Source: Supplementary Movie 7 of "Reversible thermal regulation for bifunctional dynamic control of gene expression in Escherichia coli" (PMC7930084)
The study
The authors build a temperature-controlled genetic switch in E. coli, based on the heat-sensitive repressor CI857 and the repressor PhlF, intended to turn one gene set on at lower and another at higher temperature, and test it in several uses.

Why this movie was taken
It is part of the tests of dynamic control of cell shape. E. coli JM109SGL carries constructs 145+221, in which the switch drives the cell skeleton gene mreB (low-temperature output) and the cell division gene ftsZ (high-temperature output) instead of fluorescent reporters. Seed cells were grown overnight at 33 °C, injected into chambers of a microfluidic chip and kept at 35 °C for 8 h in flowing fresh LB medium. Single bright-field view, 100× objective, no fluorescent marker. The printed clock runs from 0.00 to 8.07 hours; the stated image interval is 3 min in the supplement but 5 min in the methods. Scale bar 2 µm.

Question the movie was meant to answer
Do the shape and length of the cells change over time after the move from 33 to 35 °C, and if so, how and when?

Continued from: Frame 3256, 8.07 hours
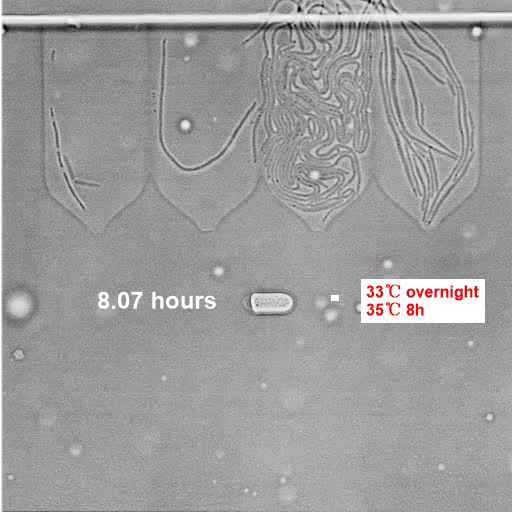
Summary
In these E. coli cells, MreB-guided wall synthesis lengthens the rod and FtsZ-driven division cuts it, so length reports their balance. The switch is designed to move from mreB toward ftsZ expression as heat weakens CI857. Founders of about 1.4 to 3 µm grew slowly from the start, gaining only 25 to 40% in the first 0.8 hours, probably while recovering from overnight culture. They then elongated faster without widening; the fourth-chamber founders divided at 7 to 9 µm from about 2.0 to 2.2 hours, and the others by about 2.8 hours. Repeated divisions shortened most rods to about 3 to 8 µm by 4 hours, while fourth-chamber cell length doubled about every 35 to 40 minutes. By 5 hours some cells of 11 to 14 µm showed no septum. From about 6.3 hours third-chamber cells folded into narrow, serpentine filaments, and a second-chamber cell grew from about 6 to nearly 60 µm. Its neighbour still divided twice, and the first-chamber lineage nearly stopped growing. Gradual, uneven filamentation fits slow change in a protein pool, probably an MreB–FtsZ imbalance, but no protein level was seen. In min-deleted E. coli JM109, ftsZ overexpression lengthened cells and mreB overexpression enlarged them [PMC4964105], but FtsZ shortage also makes filaments [PMC5061873].

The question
Yes, length changes, in a sequence: about 10% growth by 0.27 hours, long first-division cells at 2.82 hours, mostly shorter rods with a few long ones at 5.02 hours, and filaments at 8.07 hours. Width stays narrow and no rounding appears, so the shape change is mainly in length, with bending where filaments are confined. The movie answers whether and how clearly, and when only approximately, because crowding hides septa and filamentation began in single cells before it was general. It is not uniform, since first-chamber rods arrest and one second-chamber cell keeps dividing. This movie alone cannot say that 35 °C is the cause: it has no field held at 33 °C, and fresh LB arrived at the same time. The paper's companion movies help. Cells grown at a steady 33 °C are mostly short rods, those at 35 °C include long filaments among short rods, and cells from 30 °C start rounder and also filament by about six hours at 35 °C. Cells stepped through 30 and 33 °C show no such folded filaments after more than three hours at 35 °C. Together these favour a temperature effect that takes hours to appear.

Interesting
First, in the second chamber one cell became a filament while its neighbour divided at about 8 and then 12 µm. I am confident of both divisions; why they differ is unknown. Different plasmid copy number or inherited FtsZ would do it, and fluorescent FtsZ with a plasmid-copy marker in single cells would test this.

Second, that filament doubled in under 40 minutes up to about 7.7 hours without a clear division gap, then slowed. Division may be blocked with metabolism largely intact. I am confident of the elongation, less so that septa are absent. A membrane dye, nucleoid stain and FtsZ and SulA reporters would separate blocked rings, excess FtsZ and SOS response.

Third, the first-chamber lineage grew to a chain of nearly 30 µm, then arrested from about six hours while its gaps widened and one end piece came away. It could reflect damage, plasmid burden or local conditions; the arrest is fairly certain, its cause is not. A viability dye, plasmid sequencing and reloading cells into other chambers would help.

